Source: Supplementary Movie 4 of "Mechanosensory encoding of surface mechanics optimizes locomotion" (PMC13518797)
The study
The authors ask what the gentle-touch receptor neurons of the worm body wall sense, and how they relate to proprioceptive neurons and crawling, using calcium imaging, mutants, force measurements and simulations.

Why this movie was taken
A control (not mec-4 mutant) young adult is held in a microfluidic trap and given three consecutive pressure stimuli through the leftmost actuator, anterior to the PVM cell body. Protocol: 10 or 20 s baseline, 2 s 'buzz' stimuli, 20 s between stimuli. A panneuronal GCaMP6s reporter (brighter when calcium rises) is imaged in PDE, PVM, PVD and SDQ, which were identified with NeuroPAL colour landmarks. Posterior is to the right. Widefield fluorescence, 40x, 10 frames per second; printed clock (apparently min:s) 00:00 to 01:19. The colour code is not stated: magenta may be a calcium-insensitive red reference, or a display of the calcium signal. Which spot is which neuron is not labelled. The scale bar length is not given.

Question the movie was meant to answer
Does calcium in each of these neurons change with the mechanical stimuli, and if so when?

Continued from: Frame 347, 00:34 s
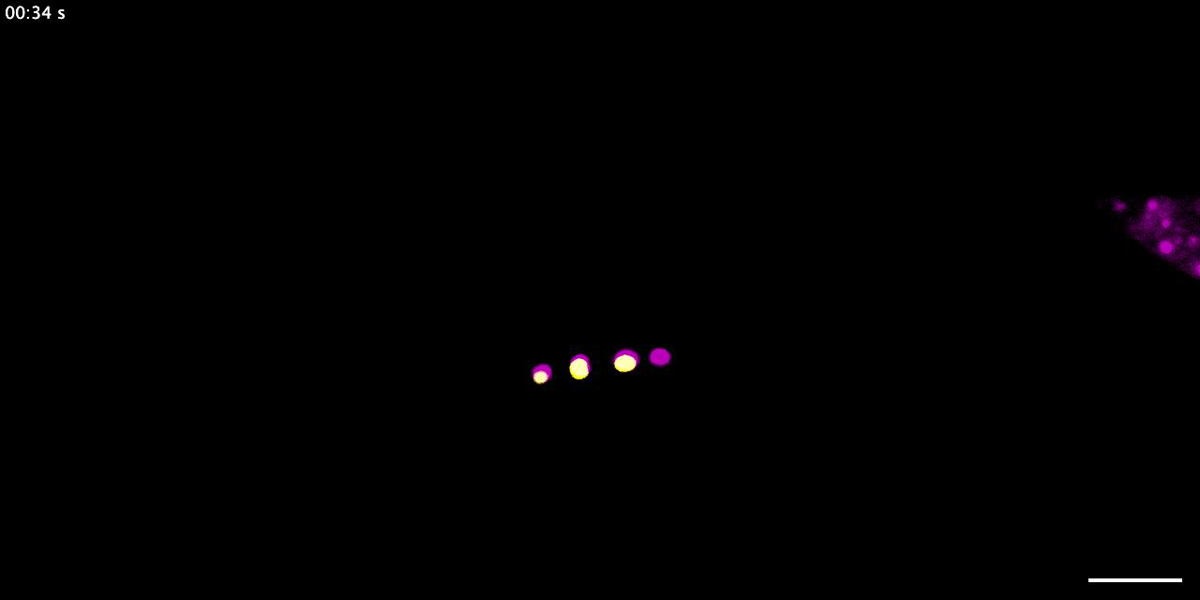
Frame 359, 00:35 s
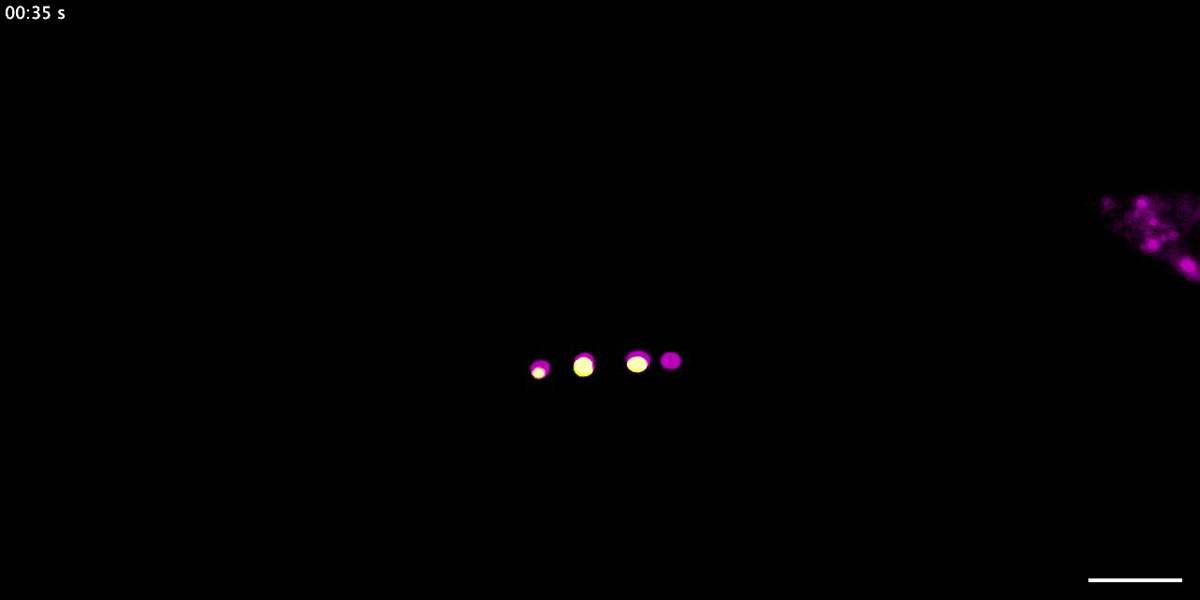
The body wall settles after its recoil while calcium stays high in the second and third neurons and begins to fall in the first. The first neuron's bright focus shrinks only modestly, keeping over four-fifths of its area a second after release; after the first press it had lost most of it in that time. Its response to the second press therefore looks larger or longer-lasting, although still the weakest of the three. The third's bright area thins slightly and the second's barely changes, though saturation could hide early decline. The fourth remains silent.

The row lengthens by about a tenth, fastest at the start, and almost entirely through the gaps between the first three cells. This repeats the overshoot and recovery seen after the first release, making passive viscoelastic relaxation more likely than an incidental muscle contraction, though a reflex contraction triggered by each press could also repeat. The presumed gut patch slides anteriorly while the third and fourth neurons move posteriorly, so internal organs probably shift separately from the body wall as fluid redistributes. No neuron shows a fresh rise during this re-lengthening, but calcium already high could mask a small one.

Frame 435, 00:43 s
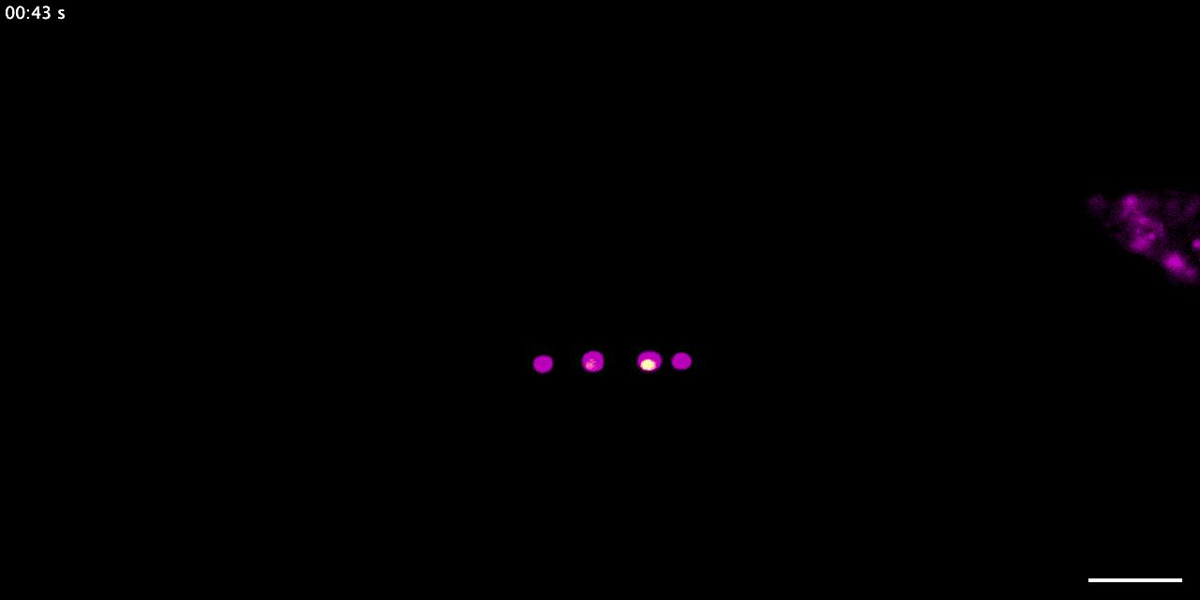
The first three neurons clear their calcium from the second press one after another, in the same order as after the first press. The first neuron is down to traces by 39 s and has none by about 40 s, roughly 5 s after release compared with just over 2 s before, so its response has grown rather than weakened with repetition. The second falls fastest between about 39 and 42 s and keeps only a faint patch at 43 s, on course to clear sooner than after the first press. The third shrinks slowly and is still clearly raised, again the last to recover.

Neighbouring somata stay in view while fading at different times, so bleaching or focus alone cannot explain this. Each cell's calcium load and extrusion probably differ, and the second's load was probably smaller this time, since its bright area at release was also smaller.

The row lengthens only about 6%, mainly between the first two cells, as the body wall relaxes. No cell shows a fresh rise, which again argues that slow strain this small does not detectably excite them.

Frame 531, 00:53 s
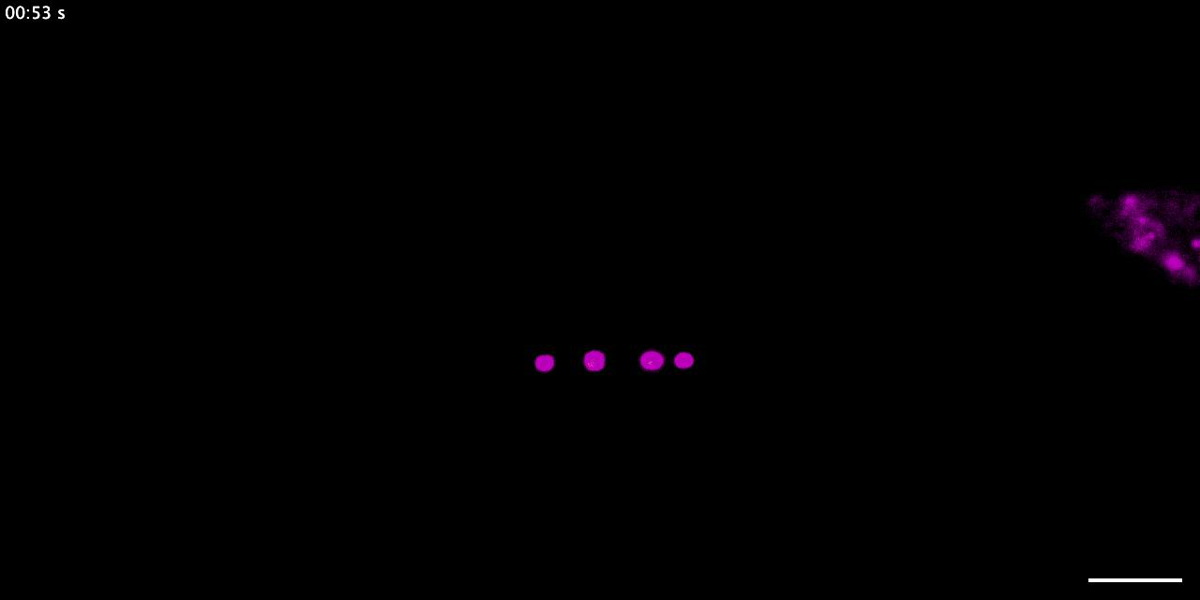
The third neuron finally clears the calcium left by the second press, while the second neuron makes another small rise of its own. The third's bright area shrinks steadily to a trace by about 51 s and is gone by 53 s, some 18 s after release. It cleared within about 15 s of the first release, so the second calcium load was probably somewhat larger or extruded more slowly.

The second neuron clears the second press by 45 s, regains a faint focus just before 50 s, peaks near 51 s and is dark again by 53 s. The third keeps fading meanwhile, so refocusing is an unlikely cause. This rise coincides with a small movement of the animal: the first cell edges posteriorly by about a tenth of a soma diameter and the first gap closes by about 4%, before both return within a second or so. A slide of the whole row of similar size near 46 s, which left that gap almost unchanged, brought no rise. With the 31 s rise, which also accompanied a small movement, this suggests a proprioceptive response to local shortening or an input shared with the motor system, rather than purely intrinsic firing, though two events cannot decide. By the 22 s interval the third press is due near 54 s, so it finds all cells at baseline.

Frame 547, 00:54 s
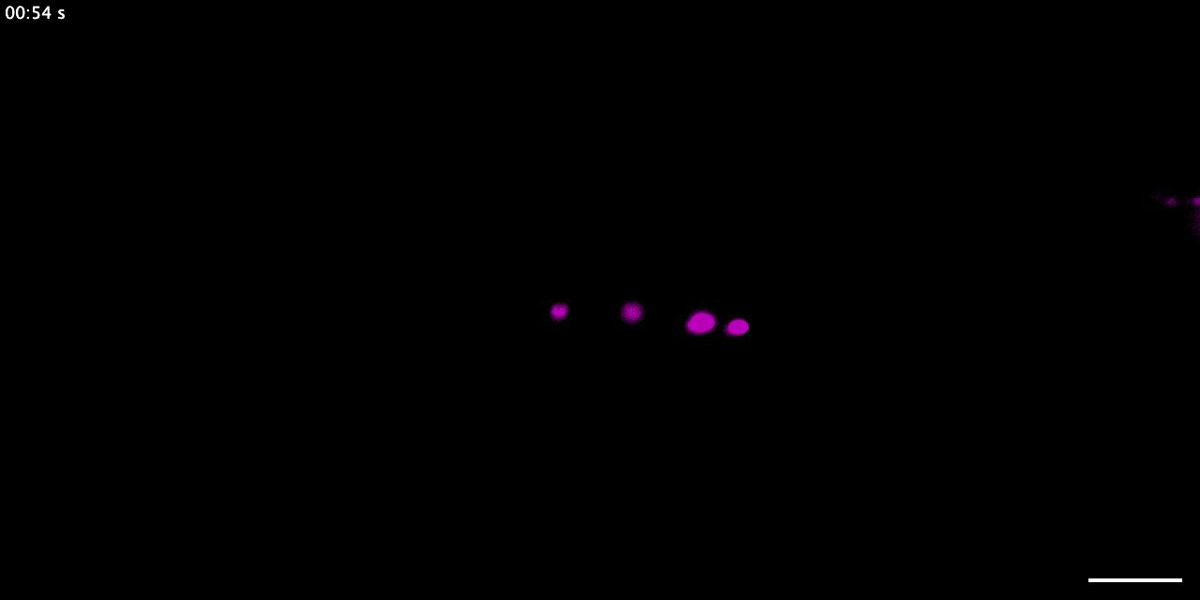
The third press arrives on schedule, and the body wall strains as it did at 10 and 32 s. All four neurons move posteriorly and sideways within about a second, and the first cell again shifts least along the axis and most sideways. The row lengthens by a little over a quarter. The first gap widens by about 45%, the second by about 20% and the last by about 15%, so strain again falls with distance from the actuator. A third event 22 s after the second makes 10, 32 and 54 s the press times with little doubt.

No soma shows a calcium rise yet, as expected if GCaMP6s trails channel opening. The first two cells blur and dim, so defocus could hide a response until release. The third and fourth stay in focus and, unlike at the earlier onsets, look nearly round. They were probably caught at full displacement before the vibration blurred them, so the slightly larger stretch seen here need not mean a stronger press. It also shows that these somata are little deformed by the press. The third has no calcium signal left, so any rise within the next second would be a clean response to this press.

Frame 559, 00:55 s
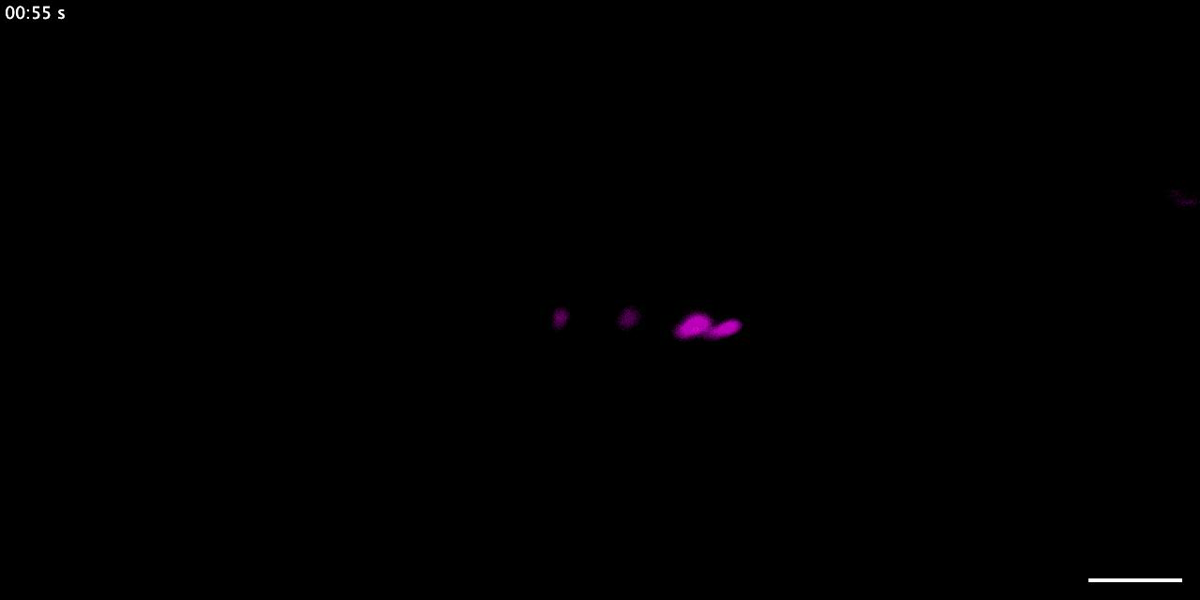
The third neuron takes in calcium for a third time, now from a dark baseline, so its response follows all three presses, each time becoming visible within about half a second to a second. A bright focus appears inside its soma at 55 s, then spreads into faint specks as the soma elongates again, too fast for calcium clearance and probably the same signal smeared by movement; that smearing may also have hidden an earlier start. The fourth neuron shares that movement and stays silent; the first two remain too dim to judge.

The body wall is shaking, not just held. Somata switch from rounded to obliquely elongated, back to round, and to elongated within about 1.5 s, while the row shifts sideways and back by a fraction of a soma and ends about 7% shorter. This fits an oscillating "buzz" blurring cells during exposure, with a momentary steady hold when they look round, while the widened gaps still indicate real strain. In similar chips, touch receptor neurons gave no visible calcium to slow or step stimuli but responded robustly to rapidly oscillating deformation (PMC10635833), so the vibration is probably the effective stimulus for any TRN here, though this movie includes no steady press to compare.

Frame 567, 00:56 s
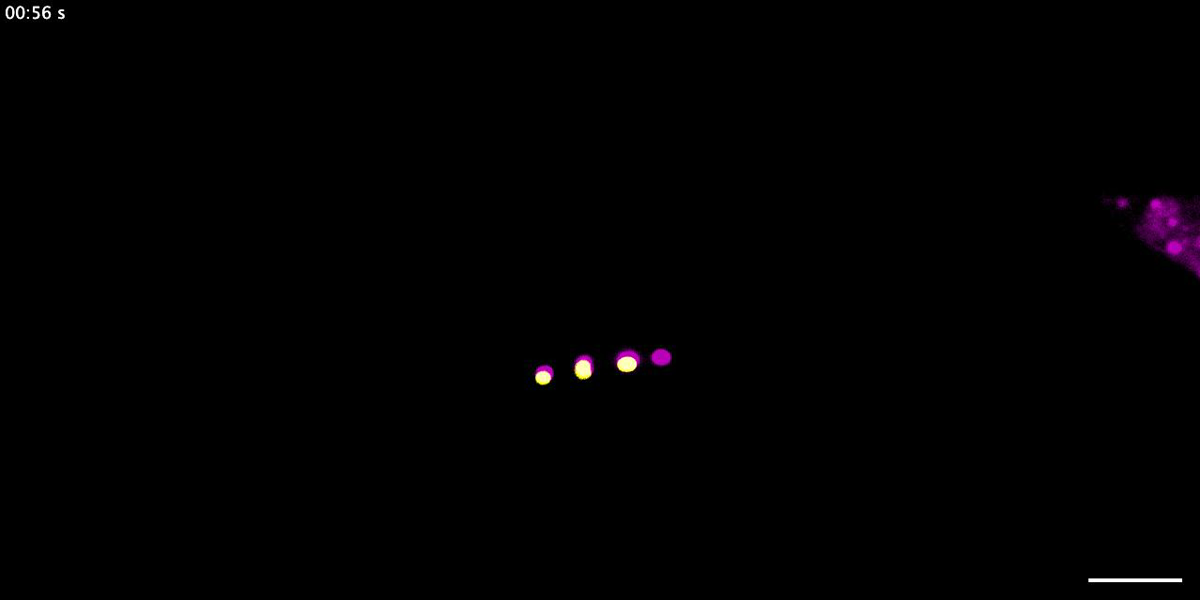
The third press releases and the body wall recoils, showing that the first three neurons have all taken in calcium again. The somata round up, and the row shortens by over a quarter. The first gap closes by about 40% and the second by about 30%, while the last changes little, matching the earlier releases.

Just before release, the third neuron showed only faint specks and the first two no calcium signal. Their brightening within a few tenths of a second is too abrupt to be new entry, and the returning gut patch supports refocusing of calcium that had built up unseen. The fourth neuron is sharp but still silent, so focus alone does not create the signal.

The second neuron was dark just before this press, as it was before the first, so two presses now support a press-linked response separate from its own activity. Its bright area is nevertheless smaller than after either earlier press, while the first neuron's is larger and now fills much of its soma. The second may be habituating as the first facilitates, although focus and saturation limit the comparison. Direct channel opening and synaptic spread remain indistinguishable.

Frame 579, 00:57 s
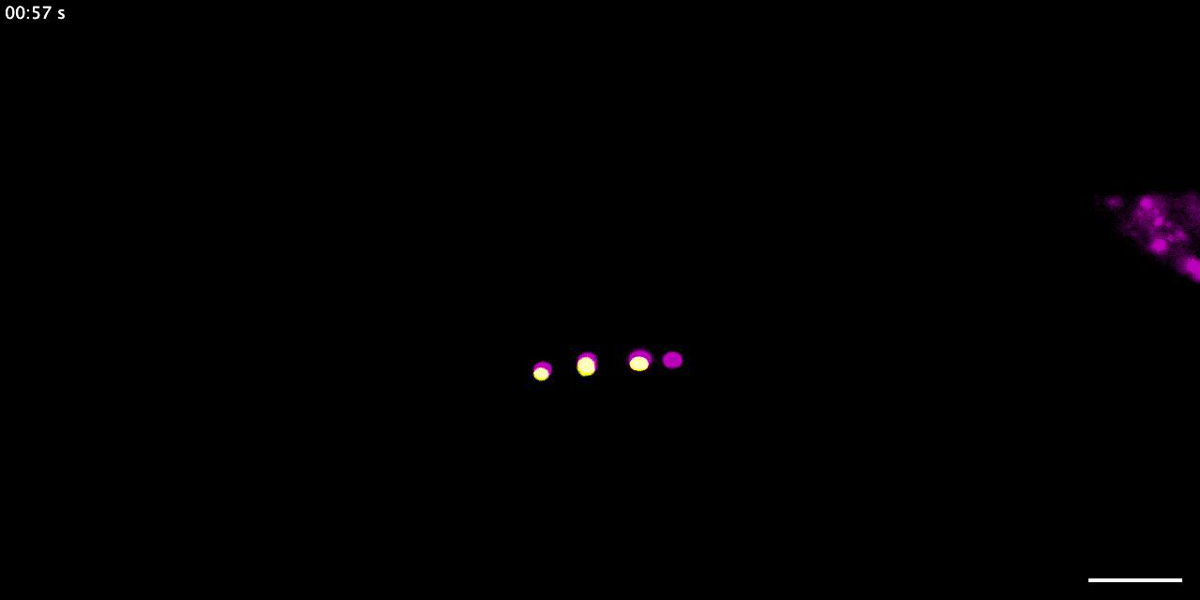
The body wall relaxes after its third recoil, while the first three neurons hold most of the calcium they took in during the press. The row lengthens by about 10%, slightly faster at first. The second gap widens by nearly a fifth and the first by about a tenth, while the last does not change. The overshoot now recovers by similar amounts after all three releases, which favours passive viscoelastic recoil, although a stereotyped reflex contraction is still possible. The presumed gut patch again slides anteriorly as the third and fourth neurons move posteriorly, so internal organs and body wall probably slip past each other as pressure redistributes.

The bright areas in the first and third neurons thin slightly, perhaps the start of calcium clearance, while the second's barely changes; display saturation could hide its decline. The fourth stays sharp and silent. No neuron shows a fresh rise, so neither release nor this slow re-lengthening detectably adds calcium.

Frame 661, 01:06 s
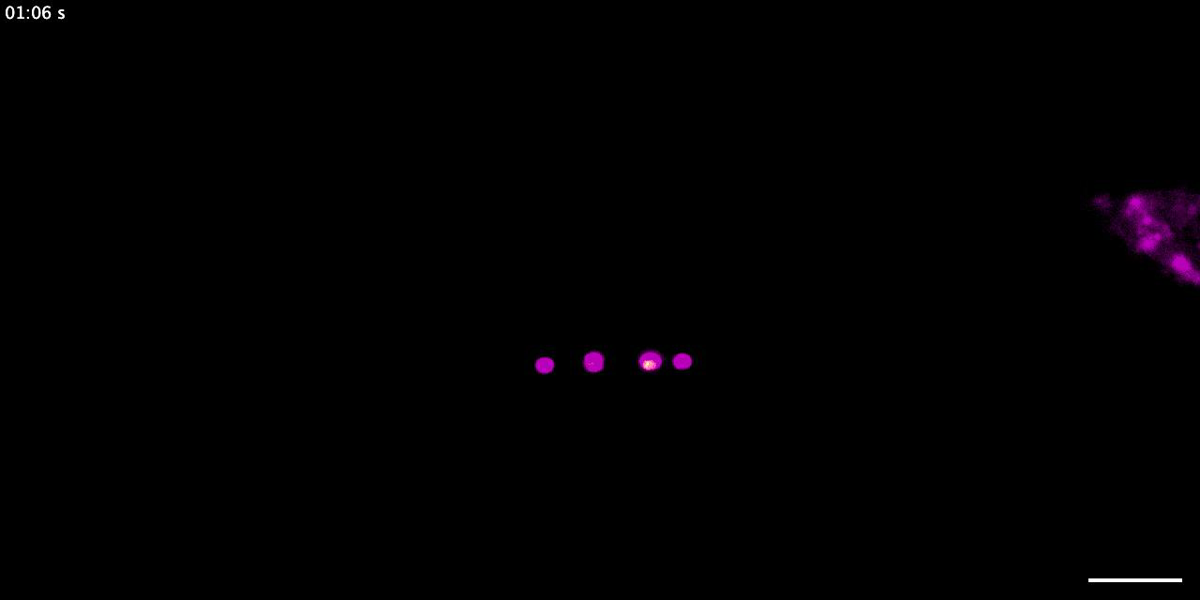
The first three neurons clear the calcium from the third press in the same order as after both earlier presses, so each cell's kinetics seem to be its own. The first neuron fades to a trace by 62 s and is clear by 64 s, about 7 s after release against roughly 2 and 5 s before. Its calcium load has probably grown with repetition, or extrusion has slowed. The second breaks into grainy patches by 60 s and keeps barely a speck at 66 s, about 9 s after release against roughly 14 and 10 s before, so its load has probably shrunk with each press. The third declines most slowly and is still raised 10 s after release.

The fourth stays sharp and silent. The row lengthens by only about 5%, mostly by 62 s and through the first two gaps, while the presumed gut patch keeps sliding anteriorly. Calcium falls throughout, so this slow relaxation again evokes no visible response, and the second neuron has not reactivated.

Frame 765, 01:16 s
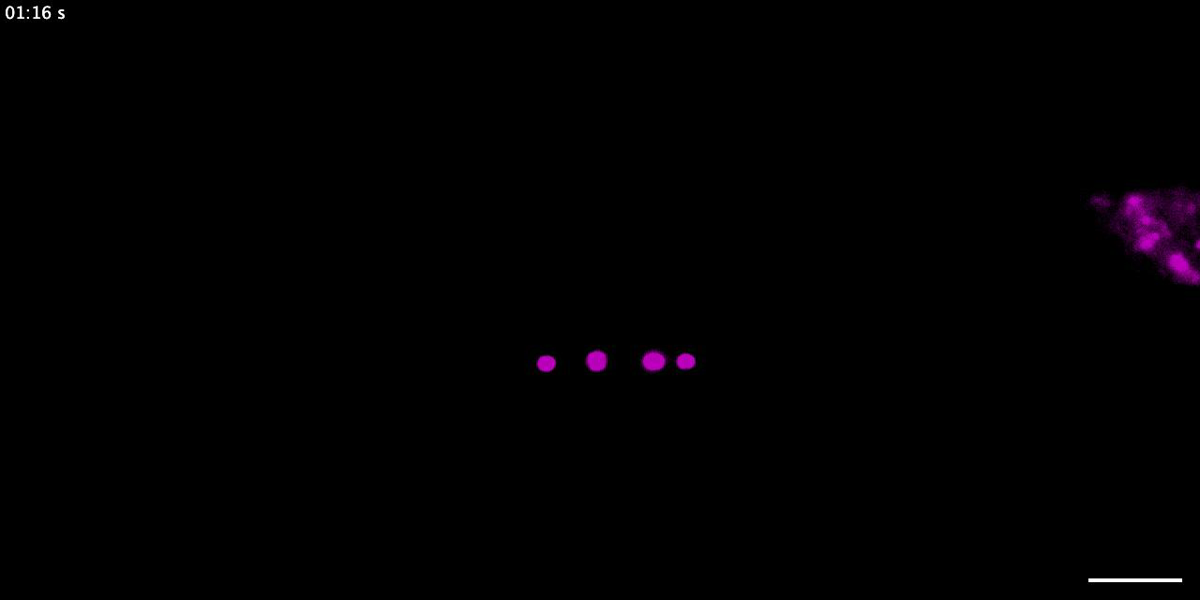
The third neuron finishes clearing the calcium from the last press, so all four neurons are back at baseline by the end of the interval. Its bright area shrinks steadily, breaks into faint specks by 69 s, leaves a trace at 71 s and is gone by 72 s. That is about 15 s after release, like the first press and a little sooner than the second, so the slower second clearance was probably ordinary variation rather than calcium building up with repetition. The neuron stays sharply outlined as it fades, which argues against defocus.

The second neuron shows no new rise. Its earlier self-generated rises came about 18 and 15 s after the preceding release, and both delays have now passed silently, so a fixed post-press rebound is unlikely. The whole row slides posteriorly by nearly a tenth of a soma diameter near 75 s and returns, without closing the first gap, and the second neuron stays dark. Sliding alone is therefore not enough to excite it, whereas both earlier rises came with a brief closing of that gap.

The row lengthens only about 2%, so the body wall has nearly finished relaxing. No jolt is seen by 76 s, when a fourth press would fall due, consistent with a three-press protocol.

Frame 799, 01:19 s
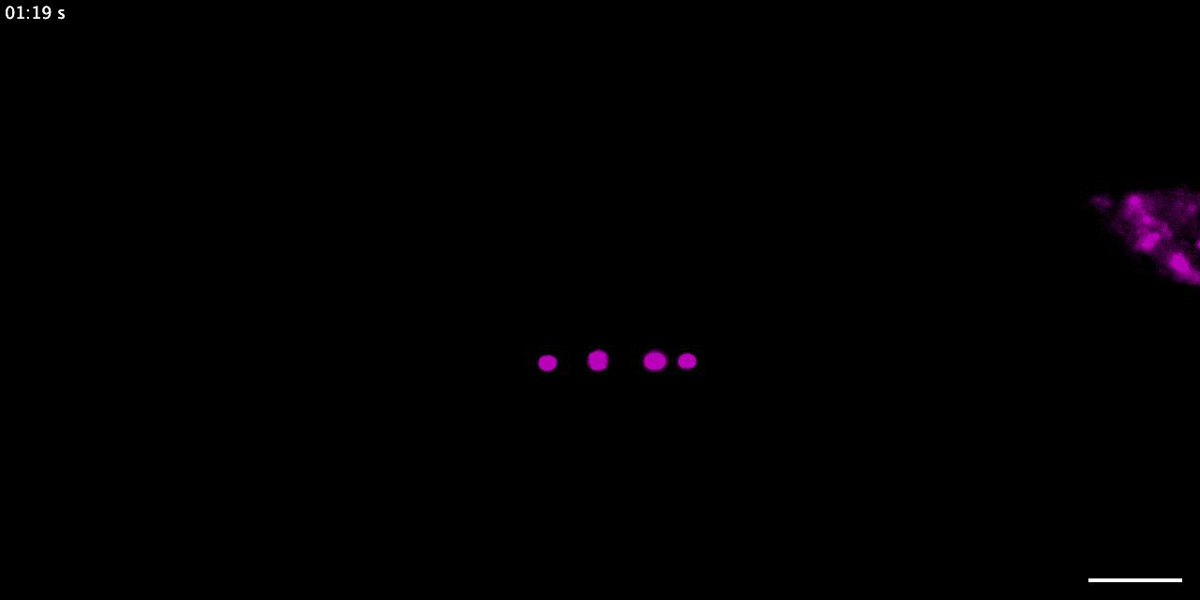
All four neurons stay at resting calcium to the end of the recording, and the body wall is mechanically quiet. A fourth press in the 22 s rhythm would have come near 76 s, and its calcium rise by about 77 to 78 s, but no soma jolts or brightens. This interval serves as a small internal control: without a press, none of the first three neurons becomes active on that rhythm. The whole row drifts posteriorly by less than a tenth of a soma diameter without lengthening, so the strain has probably relaxed.

Across the movie, the third neuron gives the cleanest press-linked response. The first repeats too, though its onset was hidden each time, and the second adds press-linked calcium to irregular activity of its own. The fourth never visibly responds. Which of these is PVM, and whether the others sense strain directly or receive synaptic input, cannot be settled here; comparison with mec-4 mutants would test how much depends on MEC-4.

